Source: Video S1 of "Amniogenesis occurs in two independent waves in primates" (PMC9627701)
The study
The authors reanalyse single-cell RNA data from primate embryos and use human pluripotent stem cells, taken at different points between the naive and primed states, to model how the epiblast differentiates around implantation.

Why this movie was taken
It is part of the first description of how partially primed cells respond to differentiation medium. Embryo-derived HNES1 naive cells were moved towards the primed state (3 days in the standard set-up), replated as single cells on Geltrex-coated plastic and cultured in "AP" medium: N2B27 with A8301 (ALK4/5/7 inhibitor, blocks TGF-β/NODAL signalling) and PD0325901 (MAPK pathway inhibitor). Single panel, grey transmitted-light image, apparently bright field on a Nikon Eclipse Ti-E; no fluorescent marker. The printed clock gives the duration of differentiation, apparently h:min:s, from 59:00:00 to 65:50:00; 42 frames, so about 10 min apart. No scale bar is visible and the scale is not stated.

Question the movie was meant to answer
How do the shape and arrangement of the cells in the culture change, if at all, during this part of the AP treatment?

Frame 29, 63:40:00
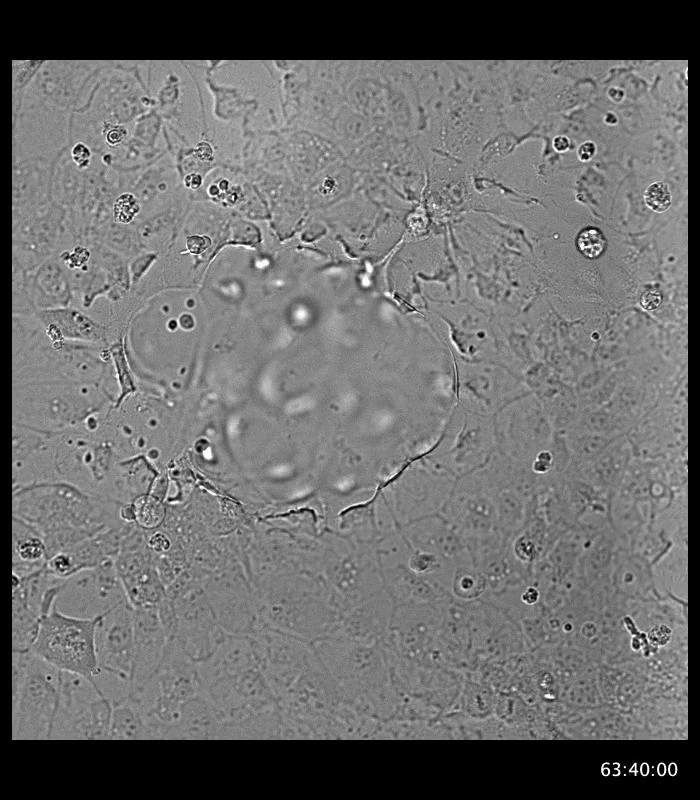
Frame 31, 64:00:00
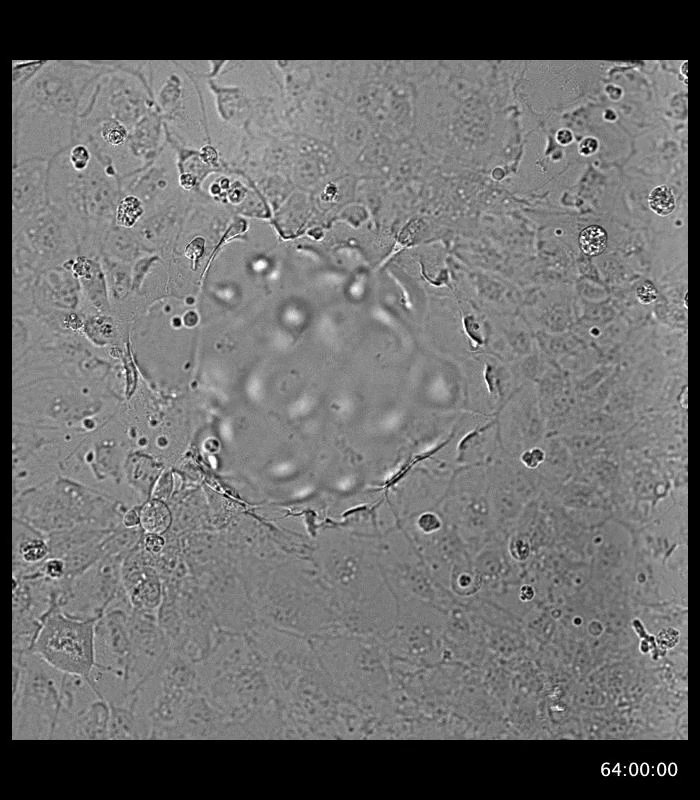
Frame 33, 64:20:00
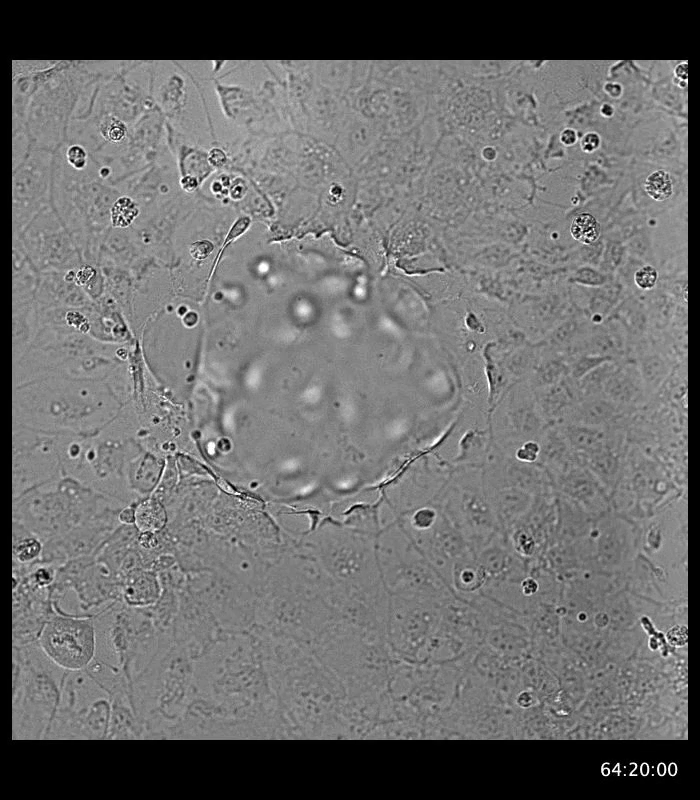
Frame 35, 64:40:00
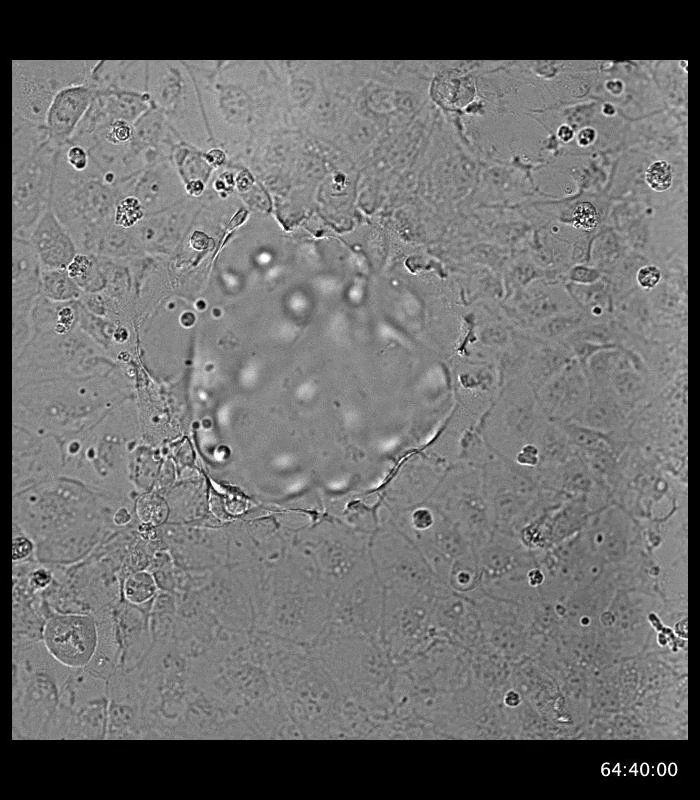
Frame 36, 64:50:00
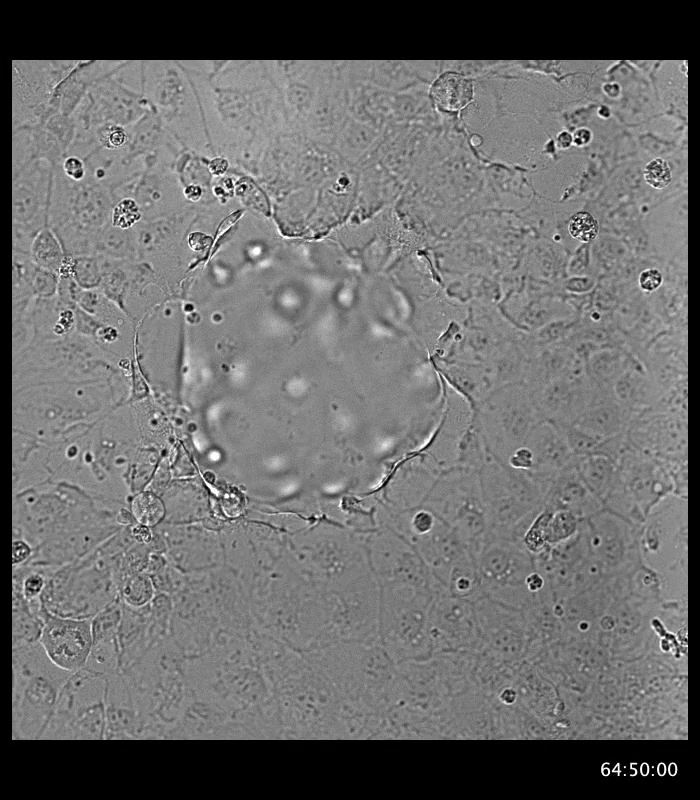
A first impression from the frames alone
Roof may keep rising while the base stays pinned, before the base slips outward. In the frames, the footprint stays within about 5% from 63:40 to 65:30 and then grows by roughly a fifth by 65:50. During the plateau, the round body on the upper roof goes from a compact bright spot with a dark ring (63:40) to a wider, fainter ring (64:40) and fades further by 65:00-65:20, while specks inside the footprint stay sharp. My notes called this phase a stop in growth. Inference: the body may be leaving the focal plane further, so the dome could gain height and volume under a pinned base until adhesion gives way, a stick-slip inflation. Footprint alone would then misreport inflation. The body could instead shrink, rotate or slide.

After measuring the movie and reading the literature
Amnion-like dome's base paused, then widened suddenly
In one dome of human amnion-like cells, the base area stayed nearly constant for about 100 minutes while some roof cells drifted further out of focus, then grew by about a quarter in ten minutes; the edge was not truly pinned, dome height was never measured, and the one indirect test of a sudden release of stored height came out against it.

Human pluripotent cells treated to become amnion-like lift off the dish as fluid-filled domes. The first reader suggested that one dome kept rising over a pinned base, then slipped outward. This report rests on one dome, one pause and one jump in the movie's last interval. Height cannot be measured here.

Three tests the idea needs went against it or could not be run. First, a pinned edge: it was not pinned. While net area was flat, the edge gained ground in some sectors and lost it in others, and the upper-right edge pulled inward just before the jump. Second, a roof giving its stored height to a wider base should sink and refocus. At the jump, 5 of 5 roof nuclei and two carried bodies blurred more, while the dish stayed in focus. Third, repeats: in the well-wide movie, 9 of 99 tracks were flagged by a test that finds most artificial steps, but 7 of the 10 events refitted show only 0.8-2.4% at the flagged step; one later enlarges by 24% where it abuts a neighbour. The other three, at adjoining or lobed domes, were viewed only.

The pause and jump themselves are real. Base area changes by 3% between 63:40 and 65:20, then by 25% in ten minutes, against a tracing error of roughly 1-5%. The final gain is one-sided: half at the right, over a flat pocket fringed by retraction fibres seen long before, half along the bottom.

Did the roof rise during the pause? Weakly supported. Over 29-40, 4 of 5 nuclei lose sharpness, and a second carried body blurs by frame 39. But over 29-36 only 1 of 5 blurs and one sharpens; the reader's own body regains contrast after 65:00; and five roof nuclei show no net spread. Any rise was probably small and late. True stasis remains possible.

I favour ordinary, uneven inflation, with neighbouring loose sheet lifting and joining. The jump and blur are seen; height, volume, adhesion failure and joining are untested. Stick-slip is weakened but not excluded, because continued pumping could hide a sinking roof.

The source paper says only that spheres grow out while attached; Figures 2 and S4 show endpoints. The nearest work I opened shows kidney-cell domes whose inflation varies over a fixed engineered base. What remains new is one unpatterned amnion-like dome with a pause and a jump. Z-stacks every five minutes over many domes would decide.

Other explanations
(1) Stick-slip: height stored under a pinned base, released when adhesion fails (about 12%). For: flat net area then a 25% jump; 4 of 5 nuclei and body B lose sharpness over the pause. Against: base not pinned; at the slip the roof should sink and refocus, but 5 of 5 nuclei and bodies B and C blur more while the substrate stays in focus; no confirmed repeat in Video S4. Continued pumping, or bodies moving, could hide a sinking roof: weakened, not excluded.
(2) True stasis of height and base, blur from bodies sliding or shrinking and nuclei flattening (about 23%). For: body A regains contrast after 65:00; body B rebounds at 41; over 29-36 only 1 of 5 nuclei blurs and N6 sharpens; no net roof spread. Against: B and N4 blur progressively, and 4 of 5 nuclei over 29-40, at a fixed focal plane.
(3) Focus drift, spliced frames or tracing artefact (under 5%). Against: constant in-dome specks, continuous 10-min clock, jump far above tracing error.

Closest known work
Nearest, opened: PMC10329037 (Marin-Llaurado 2023). MDCK domes on patterned footprints delaminate spontaneously and their inflation fluctuates over a fixed base. Same: the base can stay constant while volume varies, so base area alone misreports inflation. Different: engineered footprint, MDCK, 3D measurement, no sudden widening in the passages read. What is left as new: one unpatterned human amnion-like dome whose base area paused and then widened by a quarter; no new mechanism is shown.
PMC10690596 (opened): MDCK domes of fixed 95 um base; accumulated fluid peels the sheet and stretches cells. Same: peeling. Different: no stepwise edge kinetics in passages read.
PMC6934680 (opened): pressure in spontaneous MDCK domes, 100-300 Pa. Different: no base kinetics in passages read.
PMC13571819 (opened): review of lumen fusion, hydraulic fracturing and coarsening; no passage found on paused dome bases.
PMC12238380 and PMC6398478: abstracts only. Nothing found for amnion-like domes pausing and then jumping; search limited to open titles and abstracts.

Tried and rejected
Texture footprint at threshold 4.2 leaked into the monolayer; only 3.0 and 3.6 used, as support. First Video S4 segmentation (33 domes, 5 false jumps) replaced by a five-threshold version with injected steps; its 10 flagged events were then found unreliable by outline fit (7 of 10 tested). The outline fit itself was not tested with injected steps, though it did register the +24% change at #47. Roof hull as a stretch measure: no net change. Moving granules rejected as focus control; in-dome specks used. Ring width against z from mmc8 not attempted: different magnification, no stated z-step.

